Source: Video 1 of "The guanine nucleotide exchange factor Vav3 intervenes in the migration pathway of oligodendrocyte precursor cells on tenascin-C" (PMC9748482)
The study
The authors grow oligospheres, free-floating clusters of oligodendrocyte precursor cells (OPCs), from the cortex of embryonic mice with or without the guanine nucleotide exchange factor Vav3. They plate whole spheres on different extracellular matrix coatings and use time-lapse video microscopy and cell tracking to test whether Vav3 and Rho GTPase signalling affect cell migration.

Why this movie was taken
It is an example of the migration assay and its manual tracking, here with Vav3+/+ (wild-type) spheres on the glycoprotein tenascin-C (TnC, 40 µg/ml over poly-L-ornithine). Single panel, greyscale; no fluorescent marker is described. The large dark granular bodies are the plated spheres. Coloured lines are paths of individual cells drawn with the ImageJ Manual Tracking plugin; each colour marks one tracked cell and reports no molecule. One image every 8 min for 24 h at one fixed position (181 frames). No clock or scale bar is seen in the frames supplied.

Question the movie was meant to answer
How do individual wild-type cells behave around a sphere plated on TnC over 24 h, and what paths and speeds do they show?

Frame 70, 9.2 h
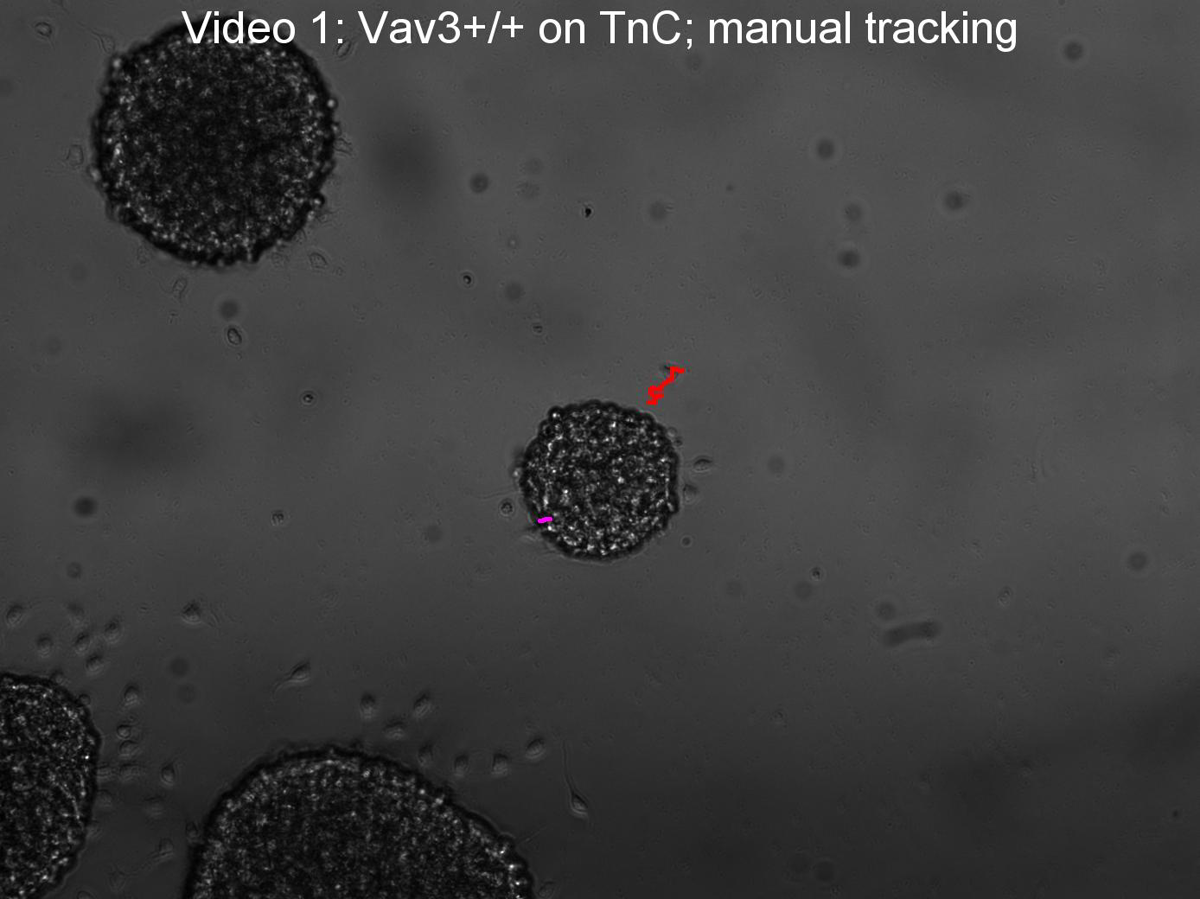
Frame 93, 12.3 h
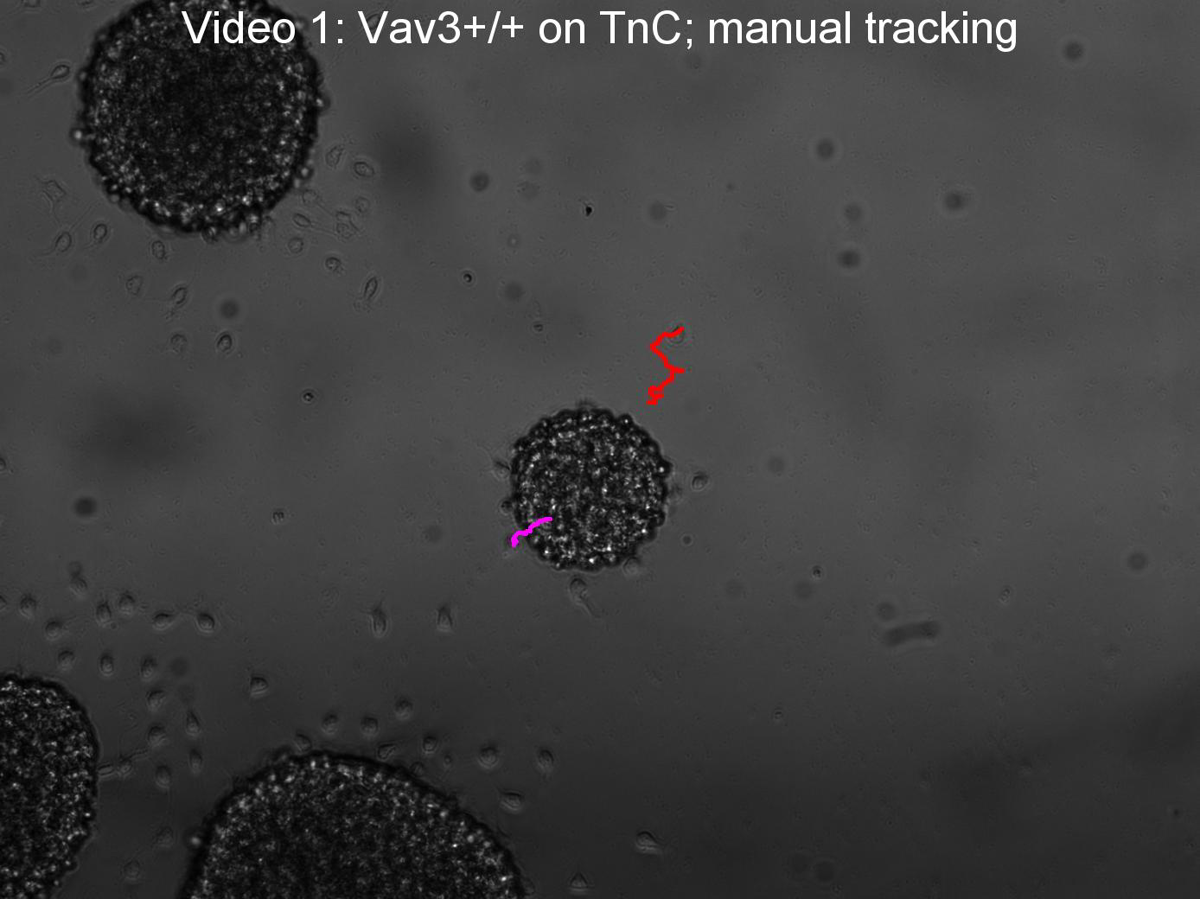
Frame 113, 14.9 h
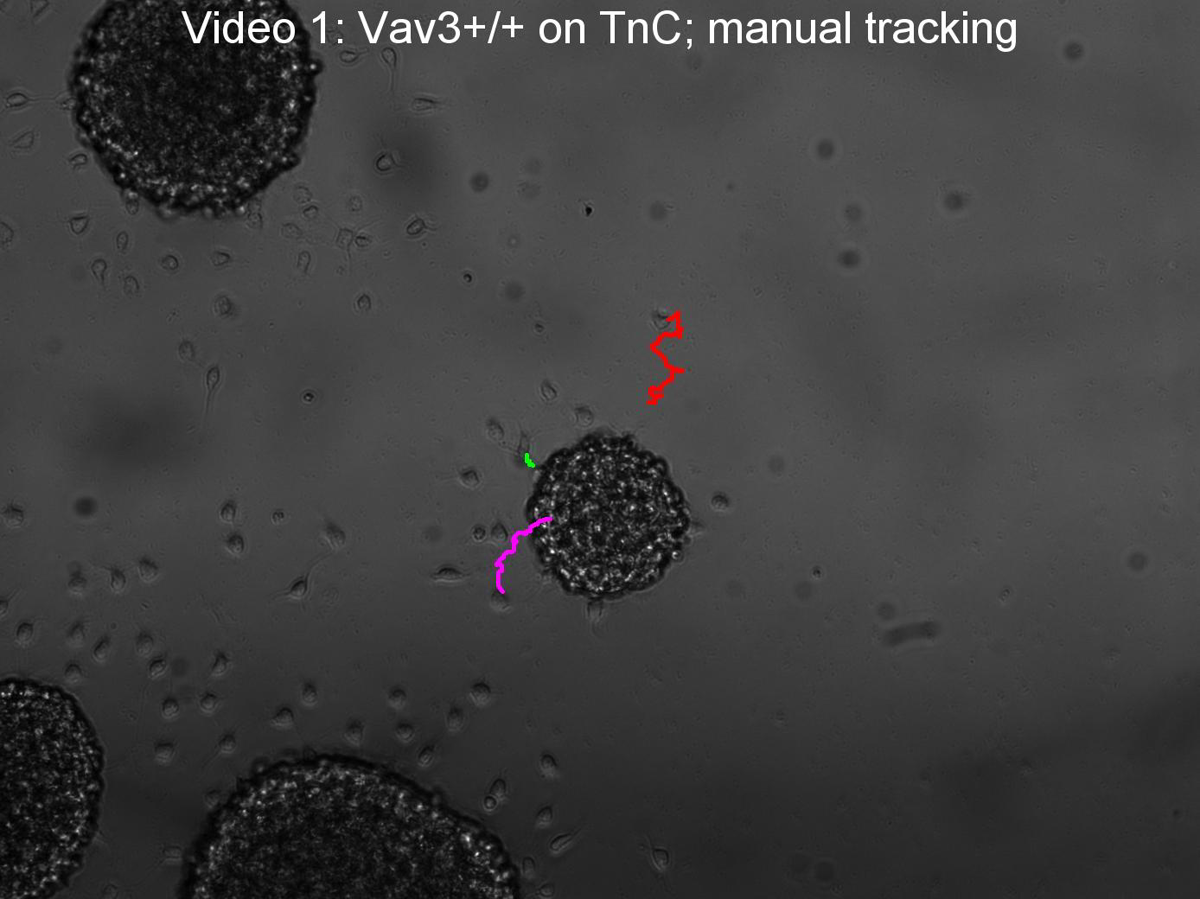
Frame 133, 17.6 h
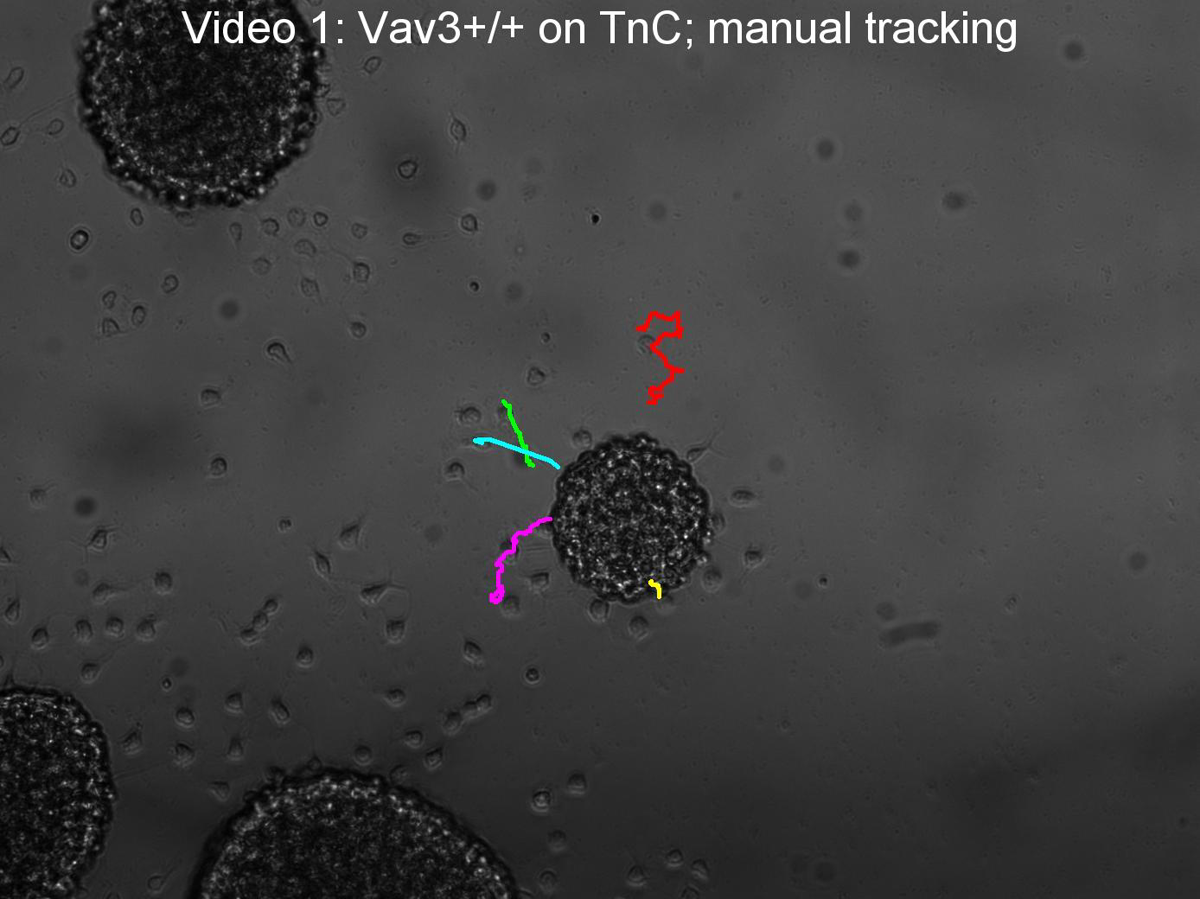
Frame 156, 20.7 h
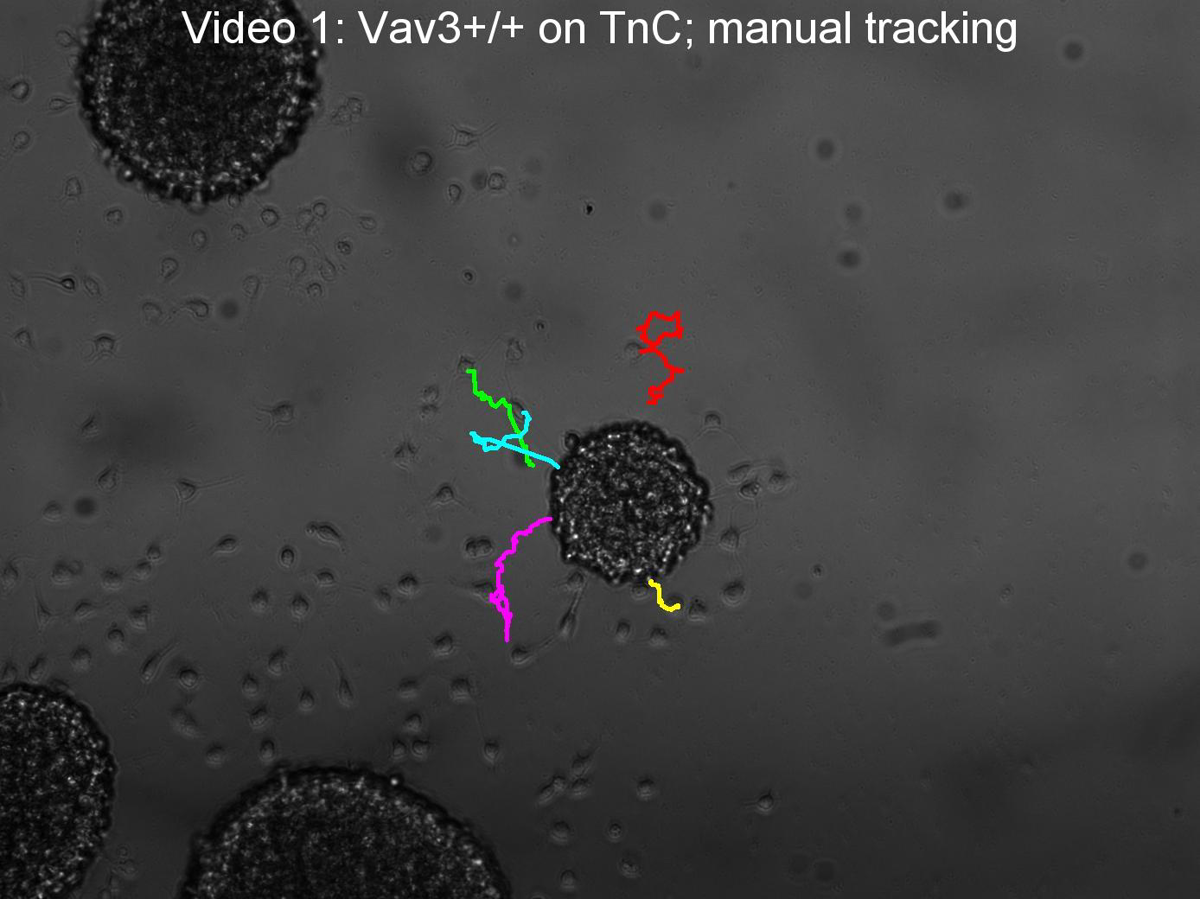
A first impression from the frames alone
An OPC body shoots about three body lengths along a thread laid down an hour earlier, which may belong to another cell. Seen: a thin thread reaches out from the rim by about 15.6 h and stays in place. At about 16.8 h a spindle-shaped body appears partway along it, and by about 17.1 h it is at the far end, beside another OPC. This is the fastest move of any tracked cell. Known: OPCs and neuronal precursors can move by saltation of the body behind a leading process. Inference: because the far end lies beside an OPC that had already left, the thread could be that cell's retained tail, used as a rail by a follower. That would be guided exit along a sibling, not self-made saltation. The frames do not show which cell owns the thread.

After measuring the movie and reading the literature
Cell leaves sphere along its own leading arm
One of five tracked cells in this movie left its sphere in a fast burst along a thin thread seen for about an hour beforehand, and the frames favour the thread being its own arm rather than a rail left by a sister cell.

What decides the question, a membrane label showing which cell owns the thread, is missing and cannot be supplied from this movie. The following is therefore a judgement on one event.

The event is real. One of five tracked wild-type OPCs leaves the small sphere in a burst along a thin thread clear since frame 118, about 70 min earlier. No separate body is seen on it in frame 126; in frame 127 a spindle-shaped body is about 43 px from the rim, and in frames 128-129 it is at the far end beside another OPC. The drawn 68.6 px step merges two moves of about 43 and 21 px, because the hand-drawn track is one frame late. The other four tracks here step at most 23 px, but a Video 2 cell reaches 35 px.

The first reader suggested a sibling's retained tail used as a rail. The frames favour the mover's own leading process, about 80%. The thread darkens at the rim before the jump, unevenly, from -9 to -27 grey levels with a dip to -12, and is at background afterwards. The body tapers into a process ahead of it, which then passes the neighbour, and the far end had been forking and changing shape. The neighbour shows no distinct snap when the thread disappears: it moves 4 and 7 px, within its usual range.

Evidence against is not negligible. A line near the neighbour predates the clear rim thread, the neighbour is drifting away and could hold a thread taut, overlay and debris hide the middle, and sphere drift exposed part of the thread. Retained rear threads do occur on PDL. The rail reading keeps about 12%.

Nor is this the usual exit on TnC. The other four tracked cells here leave without a long thread and jump, and in Video 2 one of five shows even a short process first. Two selected exits on PDL in Video 3 show process growth from the rim and then body movement where ownership is easier to read; they show the sequence is possible, not how frequent it is. Nothing here tests TnC, Vav3 or mechanism.

All six figures of the paper were viewed: they give mean speed, halo and counts, with no step-level data. Saltatory OPC movement with fast soma propulsion is in print (PMC3648797). What remains is a single example at exit from a sphere, and a reminder that manual tracks can merge brief steps.

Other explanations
1. Follower uses the left neighbour's retained tail as a rail: about 12%. For: line or fan under the left neighbour by f111-117; retained rear threads occur in Video 3 f36-39; the neighbour is moving away. Against: rim segment vanishes behind the mover, no distinct recoil, process continuous with the mover's front. Untested: membrane ownership.
2. Own process grown in contact with the neighbour's lamella or tail: cannot be separated from the best explanation or rival 1.
3. Tracking switch between two cells: about 3%. Body count goes from two to three, with both earlier cells still present. The one-frame overlay lag is real but only merges two steps.
4. Passive pull by sphere drift: about 2% for the jump. Drift of about 15 px in about 1 h can expose the thread, not move a body 43 px in 8 min.
5. Splice or dropped frames: about 1%. Frame differences at f126-128 are 3.4-3.8, inside the range 2.5-4.5, and neighbouring cells do not jump.

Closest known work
PMC3648797 (opened, passages), nearest: OPCs alternate rest and movement; mean 10, maximum 120-140 µm/h on poly-L-lysine (from earlier work it cites); the front of the soma swells before fast propulsion. Same: rest-then-jump of the soma. Differs: isolated cells, no sphere, no TnC. Left as new: only a single example of such a jump at exit from a sphere on TnC.
PMC9748482 (opened): the source; mean speeds only.
PMC7490296, PMC11790904 (not opened, abstracts): neurons extend a leading process, then move the cell body.
PMC3522601 (not opened, abstract): soma translocation in Schwann cells.
PMC7159924 (not opened, abstract): pioneer progenitors guide later stem cells; different cells.
No paper on OPCs using a sibling's tail as a rail appeared in searches 28, 31, 35.

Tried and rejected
My first wording, that process-first exit is common here, is withdrawn: 1 of 5 tracked cells in this movie and 1 of 5 (short process) in Video 2. "The neighbour stays put" is also withdrawn: it drifts away, without a distinct snap. Kymograph: overlay and debris mask the middle, so no tip growth rate is claimed. Automatic body centroid: captured another cell, discarded. The 68.6 px step as one 8-min move: rejected, overlay lag. Tracking switch and splice: rejected. Absolute µm/h: not claimed.

